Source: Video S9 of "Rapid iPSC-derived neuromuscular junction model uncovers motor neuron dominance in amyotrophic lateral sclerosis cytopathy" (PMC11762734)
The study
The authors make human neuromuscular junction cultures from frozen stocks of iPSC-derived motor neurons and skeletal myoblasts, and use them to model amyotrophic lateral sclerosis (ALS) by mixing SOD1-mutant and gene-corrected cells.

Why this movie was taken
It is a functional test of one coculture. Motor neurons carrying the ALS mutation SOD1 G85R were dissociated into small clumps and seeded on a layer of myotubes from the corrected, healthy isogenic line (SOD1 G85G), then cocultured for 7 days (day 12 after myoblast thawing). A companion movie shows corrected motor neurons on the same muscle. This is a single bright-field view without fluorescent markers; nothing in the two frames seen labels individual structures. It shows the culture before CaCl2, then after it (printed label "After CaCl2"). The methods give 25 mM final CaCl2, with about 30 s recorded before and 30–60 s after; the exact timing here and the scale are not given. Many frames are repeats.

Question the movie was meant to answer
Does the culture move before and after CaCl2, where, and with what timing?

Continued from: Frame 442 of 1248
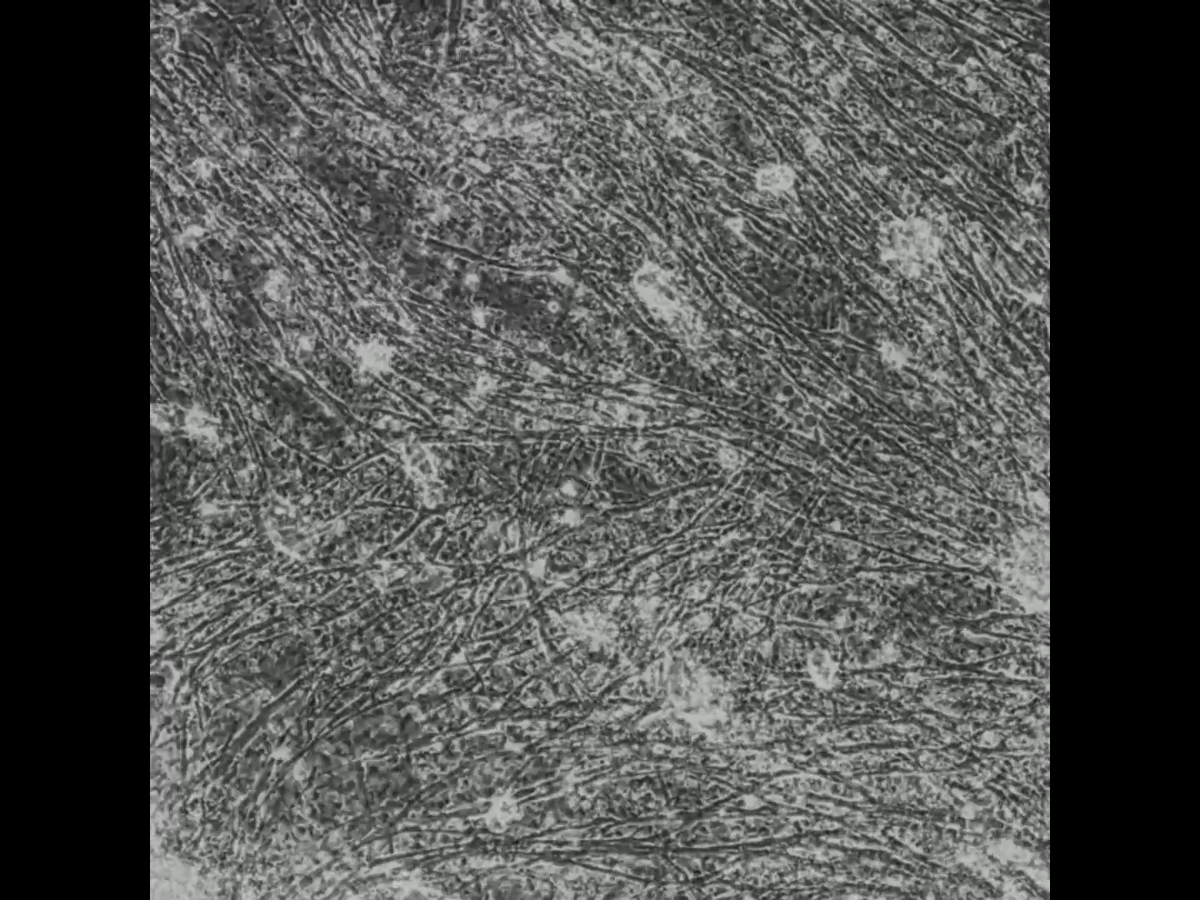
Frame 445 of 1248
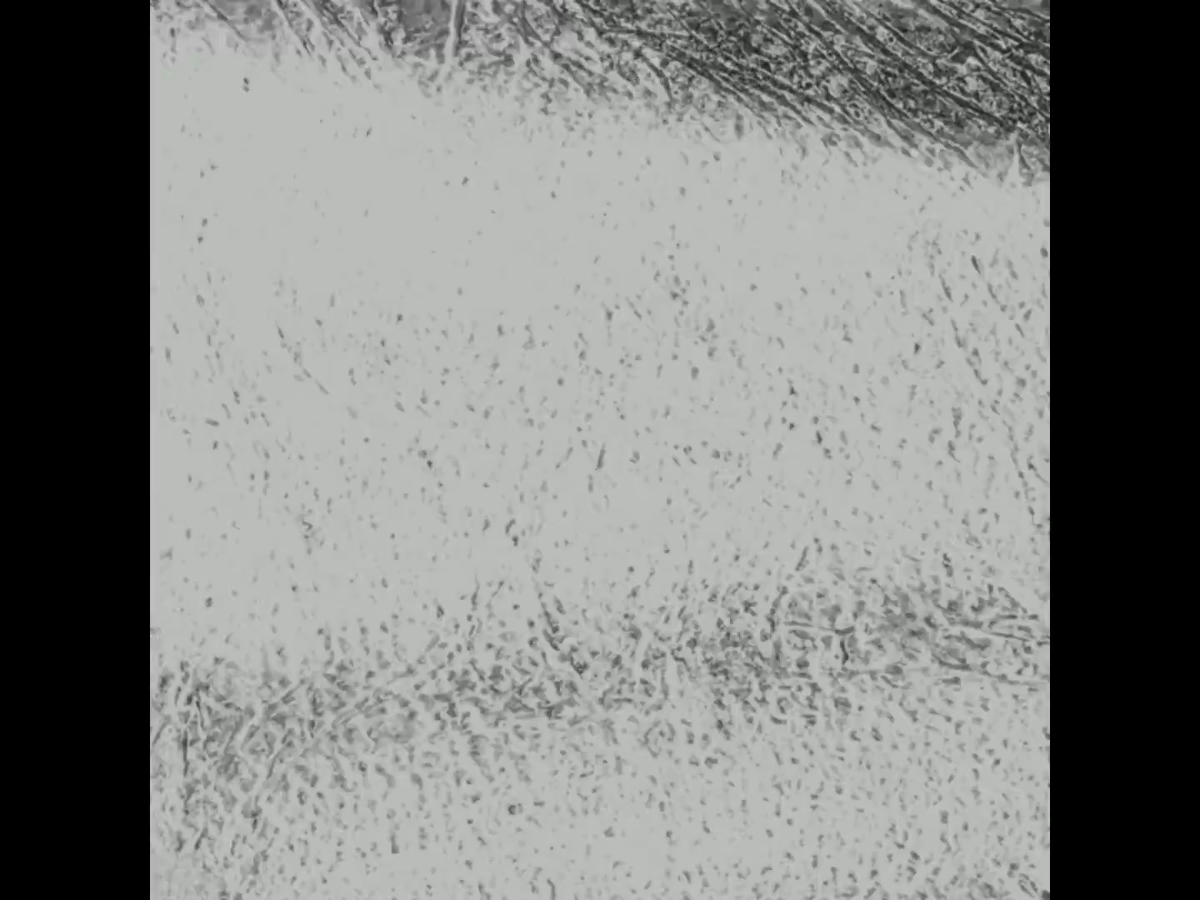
The muscle sheet is still attached, and the deformation that had just begun probably continues, but for these few frames most of the culture is hidden by the strongest optical disturbance so far. Where fibres remain readable, mainly along the upper margin and in fragments of the lower band, they keep their spacing and grain and do not return to their baseline positions. A flood of light this abrupt and broad fits a tilted or rippling medium surface, probably from a pipette adding CaCl2; contracting or dying cells would not vanish in sweeping bands.

The glare hides part of the early response, so its speed and the order in which regions follow cannot be read here. A refracting surface could also shift the apparent position of what remains visible, so the test is whether fibres are still displaced once the view clears.

The response comes while fluid is still moving. Calcium entering the SOD1 G85R terminals, calcium acting directly on the healthy myotubes, and the mechanical push of the addition are all possible triggers.

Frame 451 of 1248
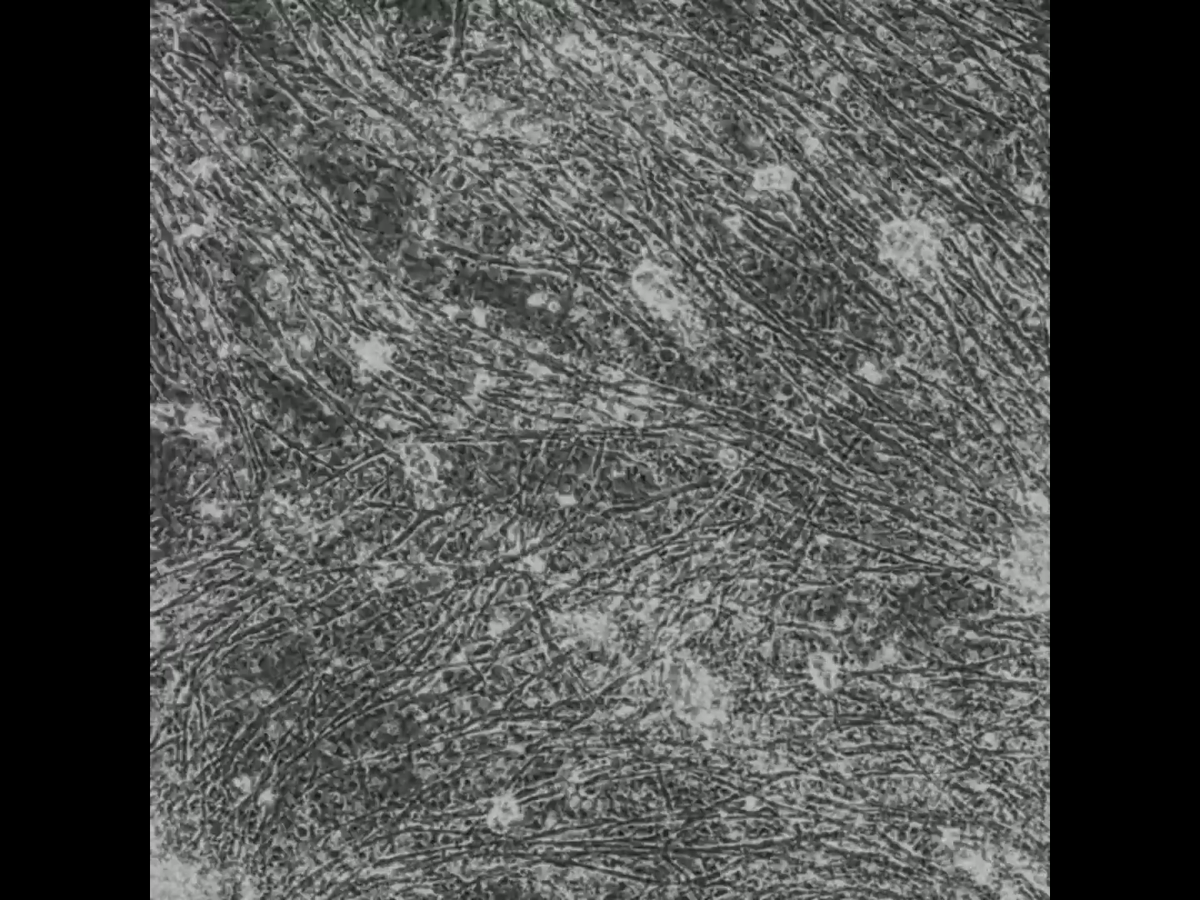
The muscle sheet comes through the disturbance shortened, not at rest. As the glare clears, fibres across most of the sheet lie off their baseline paths by about 0.3% of the field's width, and by 0.6% or more where they move most. The left-flank clump is displaced toward the upper margin, the small clump near the lower margin rightward, and the lower right one downward. The upper part moves less. Fibres and the clumps embedded among them shift together, in directions that differ from region to region, so the whole stage has not moved. The offset outlasts the glare, which makes an optical shift unlikely.

This is best read as a small, sustained contraction of coupled myotubes pulling on one another through the sheet. It is held for these frames without visible recoil, as partly fused activity would be, though this interval is too short to show relaxation.

Some small rounded bodies, below the large upper-right clump and near the centre, move independently of the fibres and are probably loosely tethered cells pushed by flow.

The contraction shows that the healthy myotubes can shorten at this stage. It does not show that the SOD1 G85R neurons drove it, since the calcium and the flow also act directly on the muscle.

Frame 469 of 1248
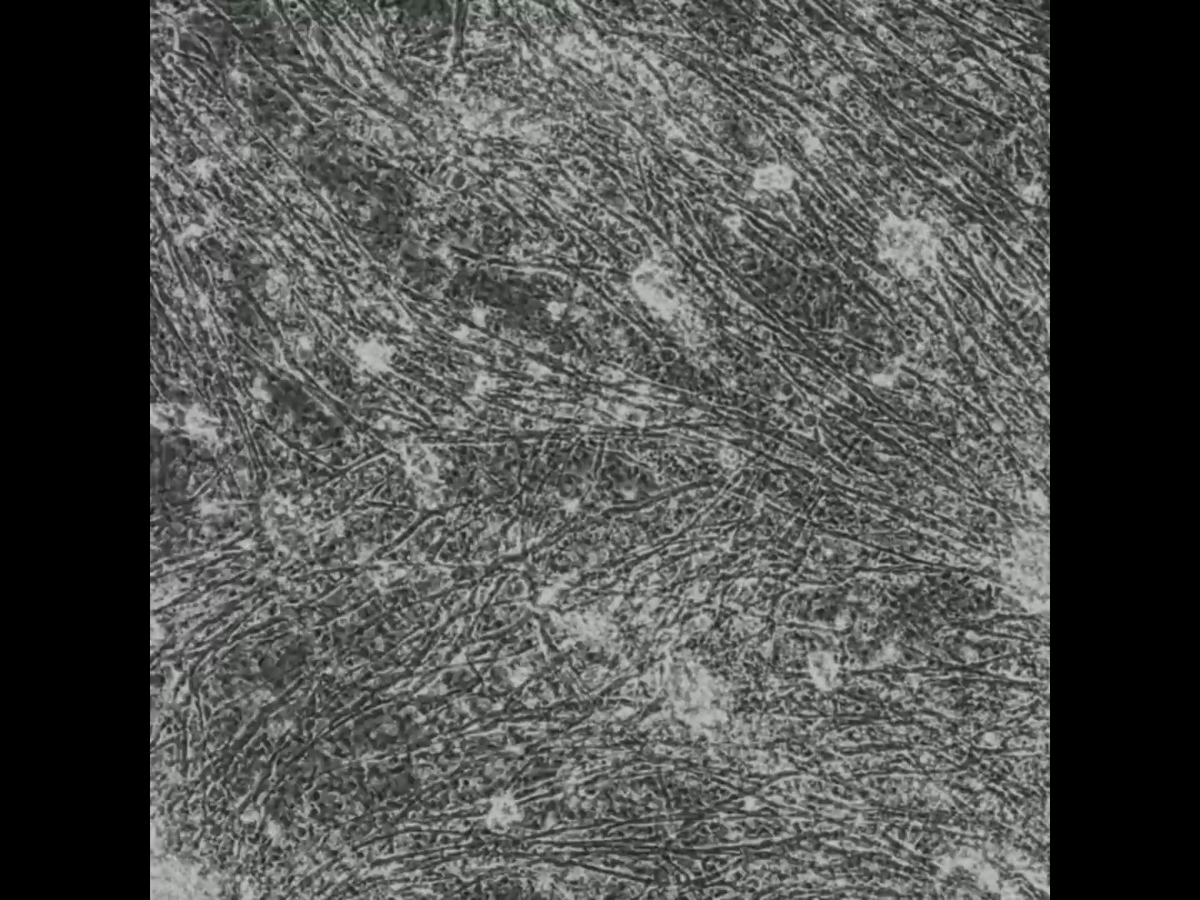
The muscle stays contracted and begins to relax slowly while the medium above it keeps moving. A bright edge enters at the lower margin, the lower-left flank pales, and both clear within a few frames. The fibres remain displaced from baseline in the same directions throughout, so the shift does not come and go with the glare. By the end, the left-flank clump and the small clump near the lower margin have recovered a fifth to two fifths of their displacement, while fibres over the sheet as a whole have recovered only about a tenth.

Gradual return toward the starting position is what relaxing myotubes would do as the sarcoplasmic reticulum takes calcium back up; detachment would not reverse. Its slowness fits a prolonged contraction more than a single twitch.

Small rounded bodies behave differently. The one below the large upper-right clump sways back and forth, and a pair on the lower-left flank leaves its place, without the neighbouring fibres, as loosely tethered cells or debris in flow would.

There is no "After CaCl2" label yet, but the continuing ripples suggest that the addition is under way. Whether SOD1 G85R terminals, direct calcium entry or mechanical stimulation started the contraction is open.

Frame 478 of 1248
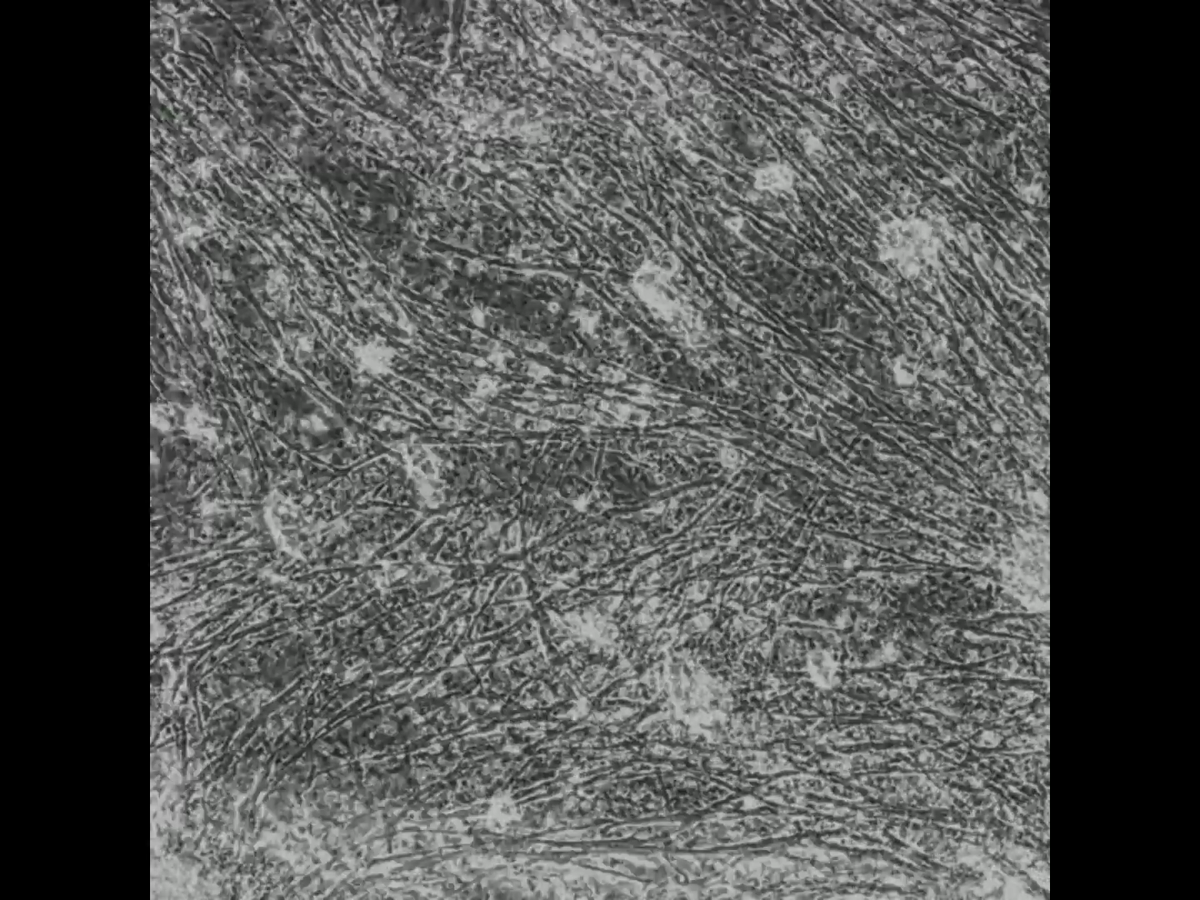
The muscle is relaxing while the medium above it moves again. A broad wash of light hides the fibres from their meeting point upward, then clears abruptly. Across the interval the sheet loses about a third of the displacement it still carried, in the reverse of the contraction's directions: the left-flank clump moves back down and the lower right one back up. The fibres are still short of their baseline paths. A steady, distributed return fits myotubes lengthening as their calcium falls and as elastic neighbours pull them out.

The loose material moves differently. Small bodies near the centre and the one below the large upper-right clump shift the same way, toward the right, without the fibres beside them, so flow moves them. A curved bright edge on the left flank becomes more conspicuous, but it is the border of a raised patch that was already there before the addition. It brightens with the oblique glare, so it is probably a lighting effect and not a cluster folded by flow.

Renewed paling along the lower margin suggests that handling or CaCl2 addition continues. The first response has therefore peaked before any label appears, and its dependence on the SOD1 G85R neurons remains unknown.

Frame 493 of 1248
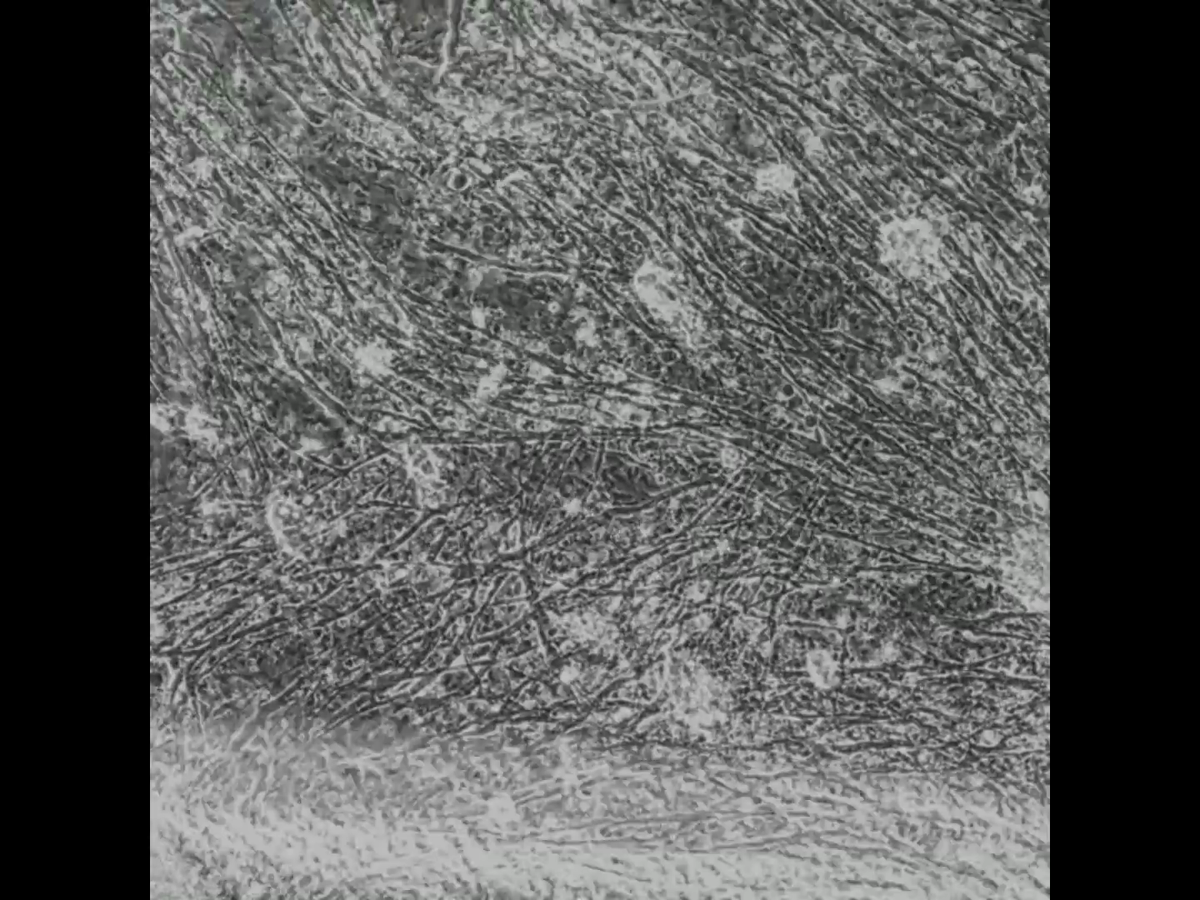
The muscle continues to relax while the medium above it sloshes. Glare hides the fibres above and around the large upper-right clump, then clears as a stronger wash covers the lower margin. In the uncovered areas the myotubes creep back toward their baseline paths, and the remaining displacement falls by about a third again, with the left-flank clump now almost home. No new shortening interrupts the return, although a brief twitch beneath either wash could be missed.

A single contraction followed by prolonged relaxation, without a second beat, suggests one episode of stimulation and not ongoing rhythmic drive. That would suit a transient trigger such as the arrival of the added fluid, by chemistry or by stretch, but a single burst of motor neuron firing would look the same.

The loose bodies reverse course. The one below the upper-right clump shifts left and then partly returns, and small bodies near the centre also change position, while neighbouring fibres do not follow. That fits tethered cells or debris in oscillating flow. The curved edge on the left flank stays where it is, as the border of an attached patch would.

Calcium may still be mixing in, and the role of the SOD1 G85R neurons is unresolved.

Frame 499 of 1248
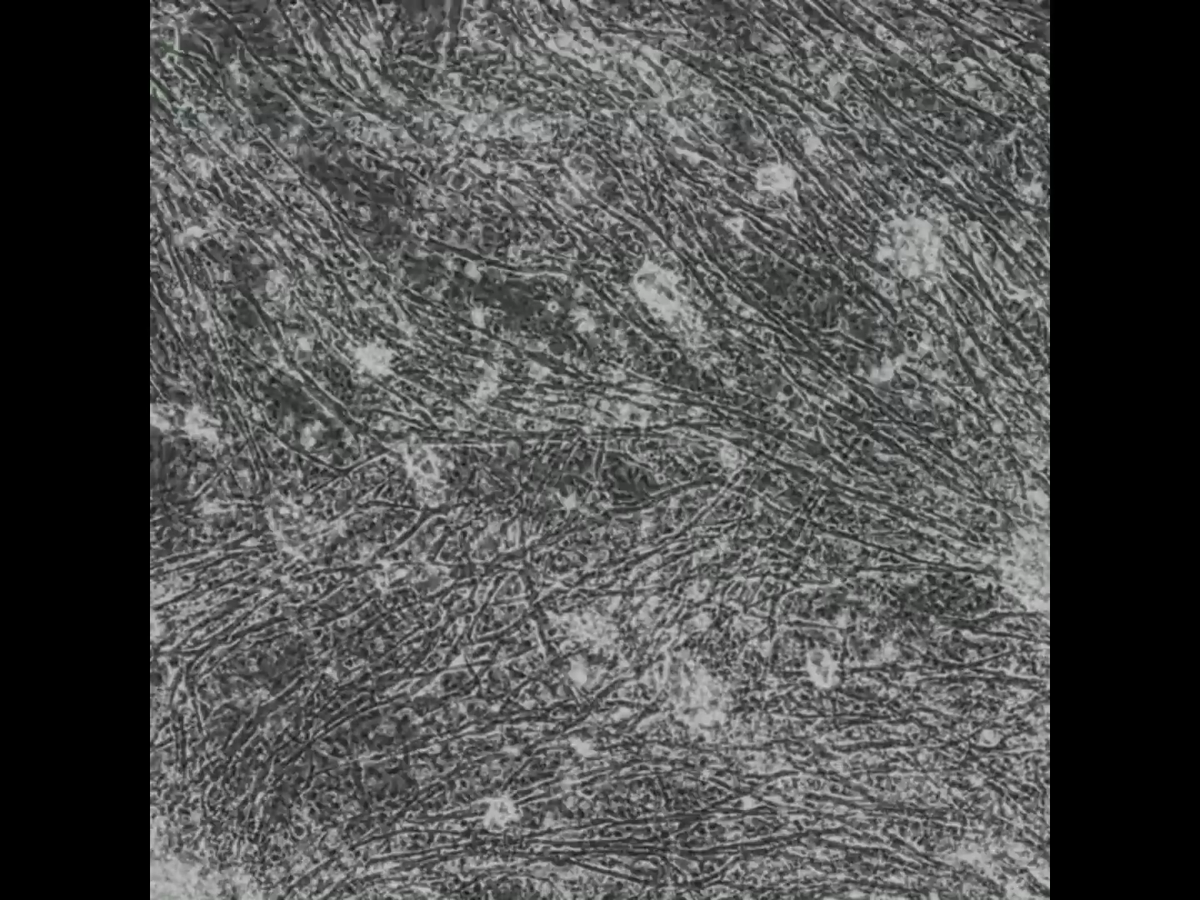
The muscle is nearly back at rest as the medium swings once more and then clears. The wash lifts from the lower margin while another covers the upper third of the sheet, and that too is gone within a few frames. Fibres in both areas now lie close to their baseline paths, with about a third of the peak displacement left, mostly in the lower half. No new shortening begins, though a brief twitch under the upper wash could be missed.

The almost complete return shows that the sheet was not torn or peeled by the addition and that the healthy myotubes can contract and relax. The small remainder could be lingering tension or a slight passive rearrangement of the sheet.

The curved edge on the left flank fades as the lighting evens out, while the fibres beside it stay put, as expected for a fixed border that shows best under oblique light. The body below the upper-right clump changes outline without moving its neighbours.

Nearly the whole sheet is now readable, so renewed contraction could be detected. With no "After CaCl2" label yet, any later response can be compared with this relaxed state, but SOD1 G85R transmission itself remains unscored.

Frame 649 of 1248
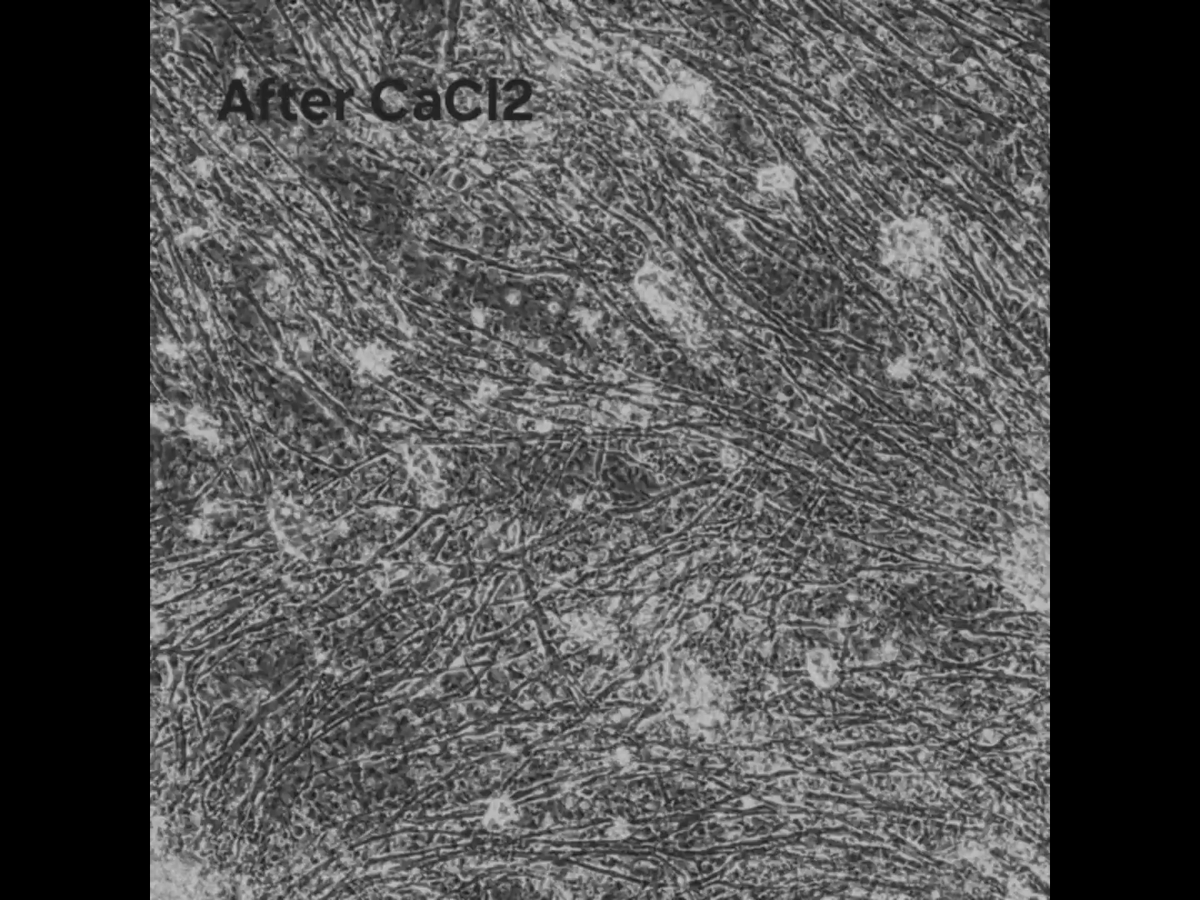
The healthy myotubes show no new contraction in the first stretch labelled "After CaCl2". Fibres on the upper-left flank and at the bundle meeting point keep their spacing and course, and the large probable motor neuron clumps stay beside the same fibres. The displacement left over from the earlier contraction roughly halves again, slowly and without a beat, so the sheet is still finishing its relaxation. Small bodies drift slowly in much the same direction, and one enters from the upper margin. They pass over stationary fibres without returning, as loose cells or debris do in settling flow.

This drift shows that the footage is live, and it continues smoothly as the label appears. The earlier sloshing was therefore probably the CaCl2 addition itself.

The pause means that raised calcium does not at once produce continuous contraction. Calcium increases release per nerve impulse but does not itself make the SOD1 G85R neurons fire, and raised external calcium lowers the excitability of other neurons (cortical neurons, PMC8163501). Silent neurons, weak transmission or muscle still recovering from its first contraction are all possible.

